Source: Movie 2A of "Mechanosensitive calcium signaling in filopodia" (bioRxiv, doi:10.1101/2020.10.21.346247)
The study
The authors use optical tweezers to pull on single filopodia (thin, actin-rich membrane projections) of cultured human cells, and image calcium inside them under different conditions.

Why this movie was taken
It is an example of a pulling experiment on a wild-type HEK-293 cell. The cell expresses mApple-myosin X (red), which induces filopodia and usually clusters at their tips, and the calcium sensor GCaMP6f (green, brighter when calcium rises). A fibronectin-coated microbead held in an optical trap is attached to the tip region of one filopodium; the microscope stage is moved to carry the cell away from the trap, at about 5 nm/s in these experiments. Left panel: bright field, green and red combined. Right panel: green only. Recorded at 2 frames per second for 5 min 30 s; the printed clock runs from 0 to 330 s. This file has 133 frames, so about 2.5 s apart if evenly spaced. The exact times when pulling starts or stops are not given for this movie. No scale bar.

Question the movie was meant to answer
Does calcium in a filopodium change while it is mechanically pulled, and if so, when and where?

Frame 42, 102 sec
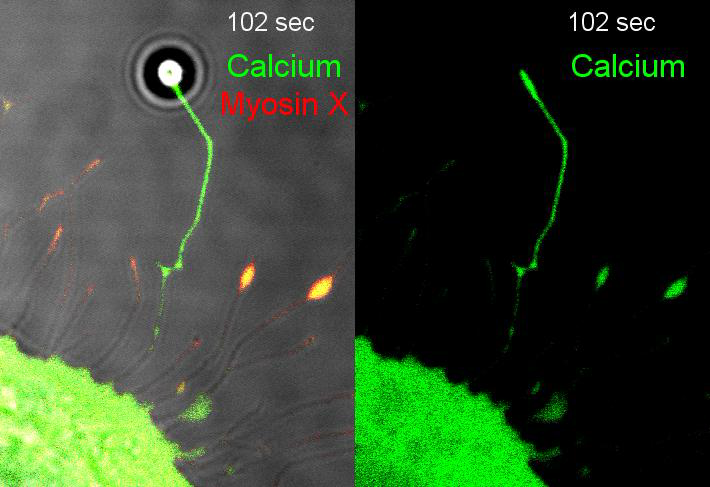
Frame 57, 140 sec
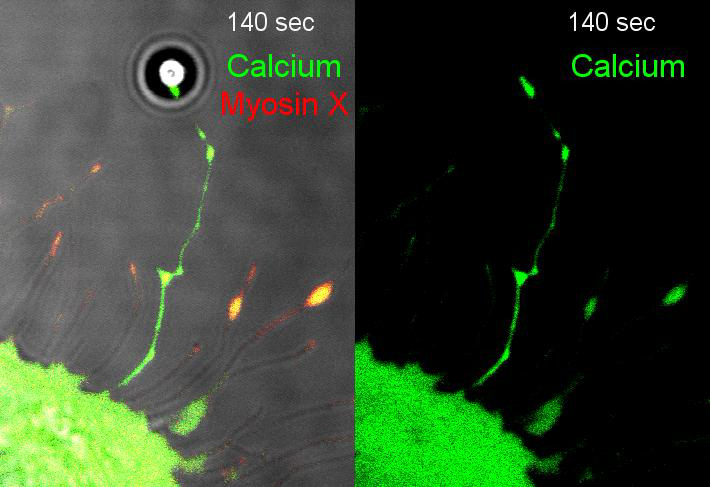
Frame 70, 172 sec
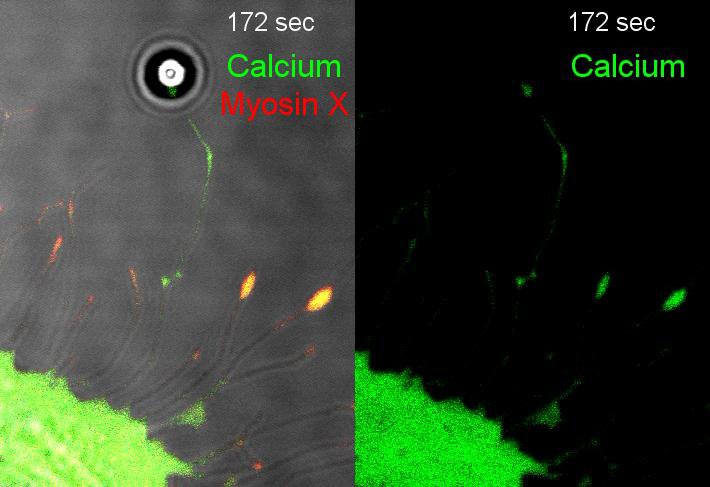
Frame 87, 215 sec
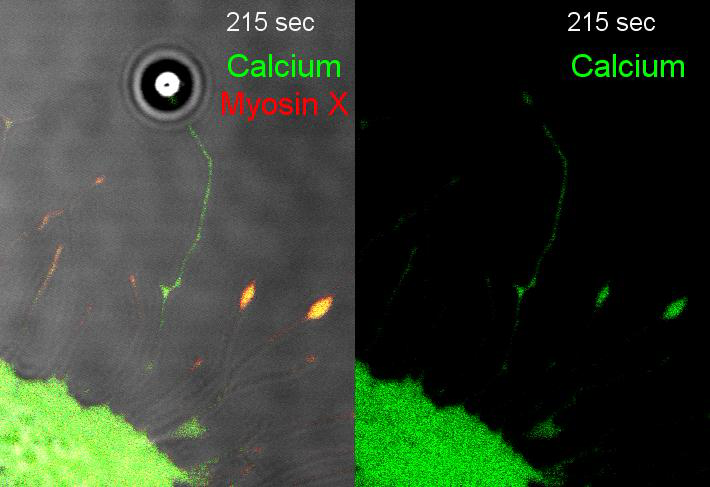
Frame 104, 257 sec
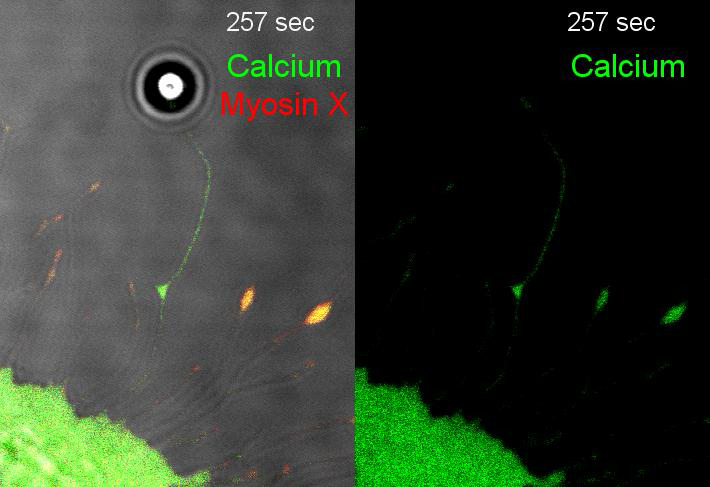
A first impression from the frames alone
Calcium activity shifts from tip-led to shaft- and base-led. Seen: the tip is bright at 102 to 130 s, fades by 150 s and stays dim to the end. The shaft, branch and base brighten again at 187, 225, 245 and 282 to 300 s without the tip. Inference: the entry site may move, through tip channel inactivation, load shifting onto proximal membrane, or loss of sensor from the tip. A tip-only force sensor does not explain the late episodes.

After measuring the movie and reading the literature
Pulled filopodium keeps calcium pulsing without its tip
In one pulled filopodium the tube beads up during a long calcium rise and its bead-held tip loses visible connection and fades, after which the remaining shaft keeps pulsing, with the end next to the cell body brightening last.

First, what could not be tested: this movie cannot show whether the tip is truly severed, whether the shaft starts the late pulses, or what caused the break. Those need tip ablation, a ratiometric membrane sensor and the full-rate recording. One filopodium carries the claim, and pulsing after tip isolation appears in none of the four other independent movies opened.

What is seen. The first rise starts near the bead and runs towards the cell within a few seconds, as the paper says. The reader is right that the tip later stays dim while the rest brightens again in three episodes. The reader missed the reason: in frames 54-57 the neck below the bead falls from 727 to 0, the tube gathers into beads, and the tip becomes a shrinking blob. Tip and shaft, tightly coupled before onset (r = 0.98), are uncoupled afterwards (r = 0.11, p about 0.5); in nine sharp late pulses the tip rises in two, the base in nine. Neighbour and cell-body signals do not follow the pulses (r = 0.14, -0.01).

'Base-led' is wrong. Among shaft segments the base is last in three of three episodes, at three background cuts. The pulses are shaft- or branch-first at this sampling.

Other movies. Movie 12 repeats the beading, dark neck and fading tip blob, followed by only a slow shaft rise. Movies 4 and 5A, unpinched, keep tip and shaft together (r = 0.86, 0.84).

Against my reading: with no background cut the neck keeps faint signal (22, against 62 early); the tip rises slightly at frame 110 and is weakly coupled at frames 111-127 (0.37). A hidden link or an unseen tip signal is possible.

Source and literature. The paper's Fig 6A-B already show pulled filopodia broken into blobs with a residual tip, read there as calpain activation; the calpain-inhibited and calcium-free examples stay whole. This suggests, but does not test, that calcium entry itself cut off the tip here. In growth-cone filopodia, calcium entries are known to start along the whole length, 42-59% at the tip. So shaft entry is not new. What is left is a single natural case in which activity outlasts visible tip connection, after bead-substrate separation stopped growing. It agrees with the paper's force-independent persistence.

Decisive test: cut the tip by laser after onset; continued shaft pulses would support it, silence would refute it.

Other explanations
1) Tip channel inactivation in a connected tip: about 8%. Against: neck darkens first, and connected tips in 2 of 2 unpinched movies brighten with the shaft.
2) Tip still fires first but lacks sensor, or passes voltage through an unseen neck: about 30%. For: faint neck signal with no cut, small tip rise at frame 110. Against: tip rises in only 2 of 9 pulses. Not excluded.
3) Load shifting to proximal membrane: about 10%. Bead-substrate separation grows about 23 px to frame 62 and about 1 px after; force is not measurable here.
4) Cell body drives the pulses: about 7%. Base last in 3 of 3; body-mid change correlation -0.01.
5) Focus, illumination or stage drift as cause of the late pulses: about 4%. Neighbouring varicosity-mid correlation 0.14. It may add to the tip's slow fade.
6) Bleaching of the whole field: poor; branch recovers.

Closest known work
Opened: PMC3907062, nearest. Xenopus growth-cone filopodia, membrane-tethered GCaMP3, kymographs: calcium entries are oscillatory, independent of the growth cone, and start anywhere along the filopodium, 42-59% of them at the tip. So shaft-started filopodial calcium entry is already known; different cell, channel (STIM1/TRPC1) and no pulling or tip isolation.
Opened: PMC5146291: L-type channels, calcium entry and calpain-1 in myosin X filopodia; stresses tips and stability; no pulling, and no tip loss in the passages read.
Opened: source preprint (passages; all figures): tip-first onset, persistence without force, calpain; no tip-less pulsing described.
Abstract only: PMC6689027 (bead-pulled myosin X filopodia), PMC8960877 (filopodia twisting), PMC13578904 (nanotube actin contraction).
Left as new: one filopodium continuing to pulse, base last, after its force-bearing tip was visibly isolated. Pearling of tensed tubes in general is recalled, not tested.

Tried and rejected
Red as calcium-independent volume marker: rejected, it jumps with green at onset (30-36 to 153), meaning bleed-through. Conservation of total green during beading: not met, with saturation, so simple redistribution is not claimed. Pulse origin: lag correlations peak at zero lag, so 2.5 s sampling cannot locate it; Movie 2B at 0.5 s covers only onset. Normalised tip fractions in late episodes at cuts 0 and 30 were meaningless where the tip did not rise and are not used. First tracking script failed and was rewritten.

